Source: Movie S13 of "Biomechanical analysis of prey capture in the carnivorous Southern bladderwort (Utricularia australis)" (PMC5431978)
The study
The authors film single traps (bladders) of the Southern bladderwort, Utricularia australis, together with live planktonic crustaceans, Ceriodaphnia dubia, one of its natural prey species. They track the animal's outline and the trap's movements. A bladder is a hollow, flexible-walled trap a few millimetres long, with an entrance closed by a trapdoor that bears trigger hairs on its outer face.

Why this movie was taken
It is recording 13 of 14 trap-animal encounters. A trap on a cut leaf fragment was glued to a hollow needle in a small water-filled cuvette and filmed from the side through a stereo microscope. The same trap was used in two other recordings. Greyscale, no stain or marker, single view; the trap entrance faces left. Recorded at 10,000 frames per second (0.1 ms per frame), played back at 10 frames per second. There is no scale bar or clock; the animal is about 0.57 mm long and 0.34 mm across, and the trap entrance about 0.54 mm high.

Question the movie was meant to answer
How do the animal and the parts of the trap move during an encounter, where, and how fast?

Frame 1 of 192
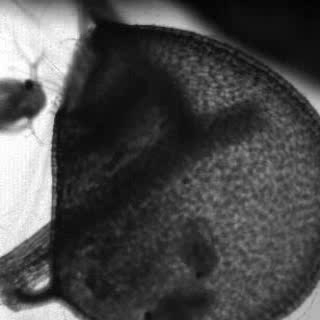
The bladder is a suction trap, probably cocked and awaiting a touch, with a Ceriodaphnia approaching its mouth head first. In Utricularia generally, glands pump water out of the lumen, so pressure inside falls below that outside and the flexible side walls are drawn inward, storing elastic energy. The closed door bulges outward against a threshold and holds back the water. When prey disturbs the trigger hairs, which probably act as levers, the door buckles and swings inward, the walls spring outward, and water rushes in carrying the animal before the door recloses. At 0.1 ms per frame, the 19 ms recording can time each step and test whether the animal can resist or escape.

Nothing has fired yet. The animal's head, with its dark compound eye, lies just outside the entrance, and its branched swimming antennae are spread, with fine bristles close to the hairs there. Whether any hair is being touched cannot be resolved. The mouth shows a pale strip whose dark inner border probably marks the closed door, although thick entrance tissue hides the door's free edge. A side view cannot show how far the walls are drawn in, so the cocked state is inferred. Dark bodies in the lumen, some with an eye-like spot, are probably earlier prey, suggesting that this trap has fired and reset before.

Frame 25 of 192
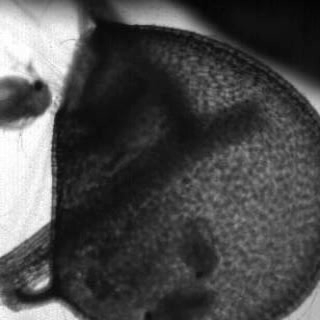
The Ceriodaphnia is delivering itself to the trap under its own power. Both swimming antennae sweep backward, the upper one folding from upright toward the tail and the lower one swinging from forward-pointing to trailing. This is the power stroke: in cladocerans, muscles pull the fringed antennae back against the water, and drag on the bristles drives the body forward. The head advances as they sweep, and its eye travels roughly 0.06 mm in 2.4 ms, about 25 mm/s. The eye shifts more than the tip of the head, so the head is probably also turning slightly.

The pace is fairly steady, without a sudden surge, and the bladder's outline and the bodies in its lumen stay put. Swimming therefore explains the approach better than suction. The head now lies almost against the knobbly, probably glandular lower margin of the door, and its outline overlaps some trigger hairs in this view, but contact cannot be resolved. Any touch so far has not triggered the trap: the pale strip that marks the door's position keeps its width, and the hairs hold their angle.

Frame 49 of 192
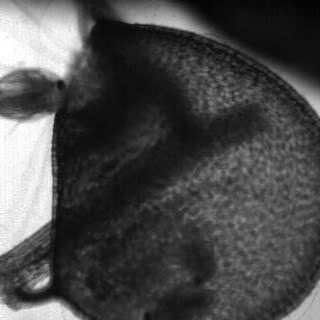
The trap fires in this interval, and its trigger hairs show it first. From about frame 26 the hairs converge, then from frame 32 to 40 they flip up toward the hinge and fold against the door. In related Utricularia, converging hairs that flap against the door accompany its snap-buckling (PMC4717191), so this probably dates the start of buckling. From frame 33 to 35 the door's border also moves inward, low on the door first, and the pale zone in front of it becomes a rounded inward bulge. By frames 46–49 the bulge has lost its smooth outline, the border lies about 0.1 mm deeper than before firing, and tissue near the hinge has cleared, so the door is probably swinging open. Contact with the hairs is the likely trigger, though no single touch can be identified.

The Ceriodaphnia responds strongly only as the door opens. Its eye advances at roughly 30–50 mm/s while the bulge grows, with the antennae trailing, then at about 190 mm/s over the last 0.4 ms. No new antennal stroke accompanies that surge, so inflowing water explains it better than swimming. An earlier prey body in the lumen shifts and the wall texture changes, consistent with the walls beginning to spring outward.

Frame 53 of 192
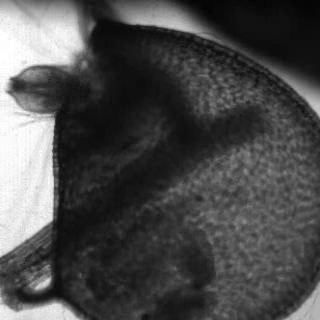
The trap is now swallowing the Ceriodaphnia on inflowing water, and the animal is still accelerating. Within 0.4 ms its head, eye included, disappears against the dark entrance tissue, leaving a little over half the body outside. I estimate its speed at about 300 mm/s at the start of this interval and 400–500 mm/s by the end, a mean acceleration probably of tens of g. The low lumen pressure and the recoil of the walls probably still drive the flow; their outward movement is mostly toward or away from the viewer, so the nearly unchanged bladder outline is no evidence against it.

The antennae make no visible power stroke. Bristles trail beside the carapace, so swimming does not explain this speed, and any escape effort is not measurably slowing the animal. At 0.34 mm across, the body fits the 0.54 mm entrance and passes close to its lower margin without visibly stalling. The door is probably still open, though the incoming head now obscures it.

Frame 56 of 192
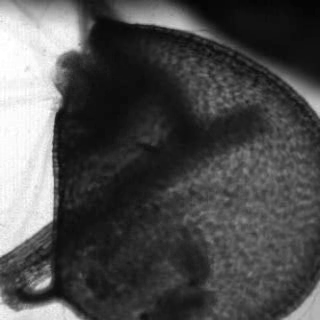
The trap's inflow is now drawing in the last of the Ceriodaphnia faster than before. Over 0.3 ms its exposed part shrinks from roughly half the body to a small hind cap. The rear edge advances further with each successive 0.1 ms, which I estimate as about 0.7, 1.2 and then 1.4 m/s. That implies hundreds of g, although part of this comes from the body turning. In related traps, inflowing water is reported to reach about 1.5 m/s and 600 g (PMC4717191), so the animal is moving at close to the speed of such a flow.

The animal pitches as it enters: its hind end swings upward while its underside slides past the lower margin of the mouth. Probably uneven flow across the entrance, contact with that margin, or both turn the head downward inside, where it cannot be seen. The antennal bristles fold in at the lower margin without a power stroke, so the animal behaves as a passive load.

Inside, earlier prey shifts slightly, and a dark streak of unknown identity slides deeper at about 0.5 m/s, in the same direction as the inflow. It may be debris in the jet, or part of the animal or door. The door must still be open, since the body occupies the mouth.

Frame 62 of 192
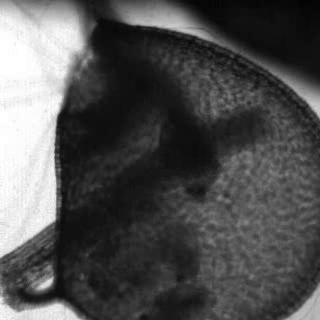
The inflow has now carried the whole Ceriodaphnia through the mouth and into the lumen, roughly 1.2 ms after its surge began. Its hind end clears the entrance within 0.1–0.2 ms. Its dark body then covers the paler area behind the entrance and emerges deeper, heading inward and downward, with a small projection leading, probably a limb or part of the head. I estimate 0.6–0.7 m/s for this tip, slower than the roughly 1.4 m/s of the hind end at entry. The animal is probably losing speed as the jet spreads in the wide lumen, though turning inflated the earlier figure and different body parts are being compared.

Older prey drifts slightly toward the entrance side, against the newcomer's inward motion, suggesting recirculation. The front margin also shifts rearward by about 0.02 mm, consistent with side walls bulging outward. The mouth stays pale and the door's border lies as deep as at any time so far, so reclosure is not evident.

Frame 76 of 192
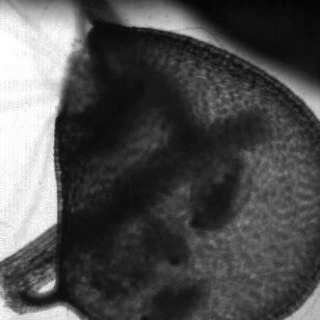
The Ceriodaphnia is losing speed and tumbling in water swirling inside the bladder, while the trap's door starts to return. The animal's leading dark spot slows from an estimated 0.5 m/s to roughly 0.1–0.2 m/s within about 1 ms, as drag and the spreading, weakening jet take up its momentum. From about frame 69, the spot stops advancing deeper, curves toward the entrance side, then rises slightly, while the body axis turns several tens of degrees. No antennal stroke is visible, so flow probably turns the animal, although wall contact outside the focal plane could contribute.

The older prey's eye-like spot rises at roughly 0.07 m/s on the entrance side, the return direction expected of one large eddy, which strengthens the recirculation reading. The leading projection noted earlier now looks more like the head with its compound eye.

The door's dark border has moved about 0.06 mm back toward the mouth since frame 62, roughly 0.04 m/s, far slower than it opened. Its own elasticity probably now outweighs the fading inflow. The lower front wall still moves rearward by about 0.03 mm, so the walls are probably still springing outward as the door returns; contact with the threshold is not resolved.

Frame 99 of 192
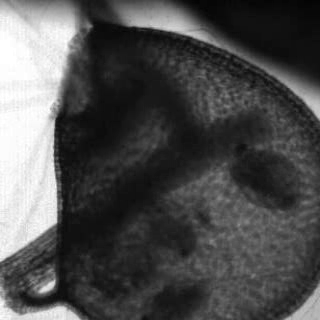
The trap's door swings back to the mouth in this interval while the water drawn in keeps swirling and turns the captured Ceriodaphnia end over end. Tissue fills the entrance again from the hinge downward, and by about frames 81–88 the knobbly, probably glandular structures that sat at the door's lower margin before firing are back in place. The lower door protrudes slightly around frames 84–90, then settles, and its border almost stops. That border still lies about 0.06 mm deeper than before firing and no trigger hairs stand out, so the door has probably closed while still buckled inward. A watertight seal cannot be seen.

In 2.3 ms the animal's axis rotates by roughly 100°, in the same sense as its earlier tumble. Its eye swings upward and then deeper at about 0.3 m/s, while the body's centre drifts toward the back wall at an estimated 0.1–0.2 m/s. Spin therefore explains why the eye is faster than before. No antennal power stroke is evident.

Older prey still creeps upward and inward, at about 0.04 m/s. A small speck, uncovered as the animal moves off, hardly shifts and may be debris on the wall. At this scale and speed, inertia could keep the water turning even after inflow ends.

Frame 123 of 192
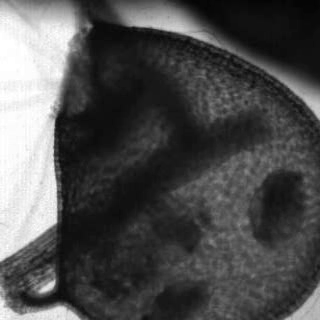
The swirl inside the trap is winding down but still carries the Ceriodaphnia, which now moves down along the back of the lumen. The animal turns another 70° or so in the same sense as before. Its spin roughly halves over the interval, while its centre travels at an estimated 0.09 m/s, first deeper and downward, then almost straight down.

Descent at the back and the older prey's upward creep nearer the entrance are opposite limbs of one large eddy, supporting the recirculation reading. The older prey also slows, to about 0.03 m/s. Viscous drag from the walls probably drains this motion, and the nearby back wall may deflect the animal. The speck stays put, as debris on the wall would.

The animal shows no antennal stroke, so it remains passive. The trap's outline and the door's border hold nearly still, which suggests that inflow has largely ended with the door closed, though its seal remains unresolved. The border remains about 0.06 mm deeper than before firing and the trigger hairs have not swung out again, so the door probably keeps its inward-buckled shape.

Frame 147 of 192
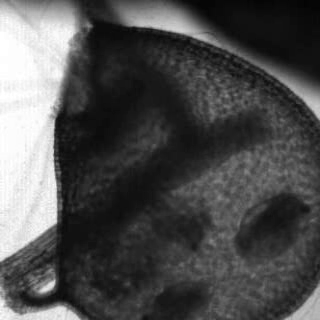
The eddy inside the trap keeps losing momentum, so the Ceriodaphnia turns and drifts more slowly. Over 2.4 ms its axis rotates about another 30° in the same sense, less than half the previous spin rate, while its centre moves at an estimated 0.05–0.06 m/s. Its path now bends from straight down the back wall slightly toward the entrance side, as expected where the descending limb of a closed eddy turns along the bottom. The older prey shifts by only about 0.01 m/s, so the flow is fading across the lumen, probably through viscous drag.

As the animal turns, its eye becomes distinct at the head, and a clear space appears beneath the upper carapace, probably the dorsal brood chamber. The carapace shows no obvious crushing, although this does not establish that the animal is alive. No antennal stroke is visible.

The trap's outline is still, consistent with a closed door, but the door is not quite at rest. Its border creeps outward by only about 0.01 mm, and late in the interval fine hairs folded against it begin to edge away from the hinge, so it may be slowly losing its inward buckle. Resetting such a trap by pumping takes about 15–30 min in U. vulgaris (PMC4717191), far beyond this recording.

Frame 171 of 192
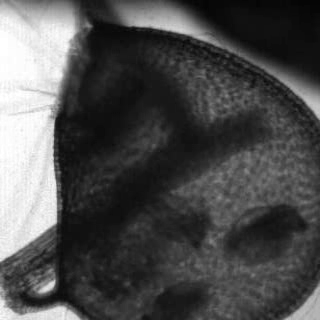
The trap's door now unbuckles, springing back to its outward-bulging shape and throwing the trigger hairs out again. It begins as a slow creep: from frame 147 to about 158 the door's border edges outward and the hairs folded against the door slide away from the hinge. It then snaps. Between about frames 160 and 167, in 0.7 ms, the hairs fan out and swing down into the open water while the border moves outward by about 0.05 mm, and the pale zone in front of it narrows. A slow start followed by a fast finish is what a snap-through of a curved shell would give. With inflow probably spent and little pressure difference left, the door's own elasticity likely drives it. In related Utricularia, unbuckling and unfolding of the hairs complete reclosure (PMC4717191). It comes about 13 ms after the hairs flipped up at firing. The door was probably already shut in its buckled form; its seal remains unresolved.

The Ceriodaphnia is still carried by the dying eddy, turning only about 15° more in the same sense, with its centre drifting downward and toward the entrance side at an estimated 0.03 m/s. The older prey moves at about 0.01 m/s or less. The animal makes no visible antennal stroke.

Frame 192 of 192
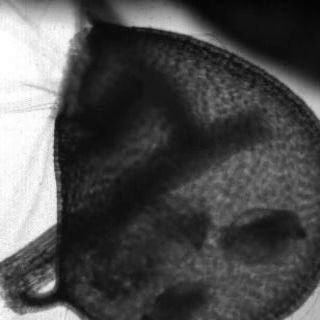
The trap is settling after its catch, with the door probably back in its outward-bulging shape. The trigger hairs stay outside the mouth and their downward swing has ended. They lift by only about 0.02 mm in 2.1 ms, perhaps a small elastic rebound damped by water, while several fine hairs separate within the lower group. The door's border holds still, about 0.03 mm further out than before the trap fired. With the pressure difference partly spent, less water pressure should push the door inward, so its own shape would set its position. This supports the door having regained its bulge, although a watertight seal cannot be seen.

The residual eddy still turns the Ceriodaphnia about 10° in the same sense, its eye dipping at roughly 0.03 m/s. Its centre drifts toward the entrance side at only about 0.01 m/s, and the older prey barely moves. The animal therefore still has some spin but has lost nearly all its travel. Its carapace looks intact and no antennal stroke appears, though so short a recording cannot separate stunned, dead and merely passive. The bladder outline holds still; re-cocking would require much slower water pumping, not recorded here.

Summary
The bladder works as an elastic suction pump: in Utricularia generally, glands pump out water, drawing in the walls until a trigger-hair touch releases the door. Here the Ceriodaphnia swam toward the mouth on an antennal power stroke (0–2.4 ms, about 25 mm/s). The trigger hairs converged from about 2.5 ms and flipped up against the door at 3.1–3.9 ms, while the door buckled inward from about 3.3 ms and probably swung open at 4.5–4.8 ms. Inflow then accelerated the animal from roughly 0.2 m/s to a peak near 1.4 m/s, partly inflated by pitching, and its hind end cleared the mouth by about 5.7 ms. It slowed to 0.1–0.2 m/s by 7.5 ms, then turned more than 200° in one sense on a fading eddy while older prey moved on the opposite limb. The door returned to the mouth between about 6.1 and 9 ms, still buckled inward, and snapped back to its outward bulge, hairs unfolding, at 15.9–16.6 ms. By 19.1 ms the animal had almost stopped. Re-cocking was not recorded.

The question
The movie largely answers this. It is clear for the animal: approach (frames 1–25), suction (45–57), deceleration and tumbling (58–99), and fading drift (99–192). My speeds are estimates scaled from body size in a single view, so motion toward or away from the viewer is missed. For the trap, the hairs and the door's inner border date hair flip (32–40), buckling (from 33–35), opening (about 46–49), return (62–90) and unbuckling (160–167). First contact, full opening and sealing are unresolved. Wall recoil is mostly out of plane; the front wall below the mouth sits only about 0.04 mm farther back by frame 76 and stays there.

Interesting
First, the animal made no visible antennal stroke from capture onward. Capture in about 1 ms may outrun its nervous response, while later passivity could mean stunning or injury. I am confident of the missing stroke, not of its cause. Filming for minutes after capture, or comparing live with freshly killed animals, would test this.

Second, the eddy persisted for over 10 ms after entry, carrying new and old prey in opposing directions. Looping of prey away from the entrance has been proposed to keep it from being flushed out (PMC4717191); here the swirl spans the whole period when the door was open or buckled. One eddy is well supported; its function is a guess. Particle tracking from two views, with and without older prey, could test it.

Third, the door recovered in two steps: a return to the mouth in about 3 ms, a pause of some 6 ms in the buckled shape, then a 0.7 ms snap that threw the hairs out. Another recording of this trap (Movie S14) repeats the sequence, with about 15 ms from hair flip to unfolding against 13.5 ms here, so it is probably a property of the door rather than of this catch. Reported unbuckling times in related species vary from 0.5 to 300 ms (PMC4717191). I am confident of the two steps, less so that the first one seals the mouth. Close-up door filming with dye could separate sealing from shape recovery.

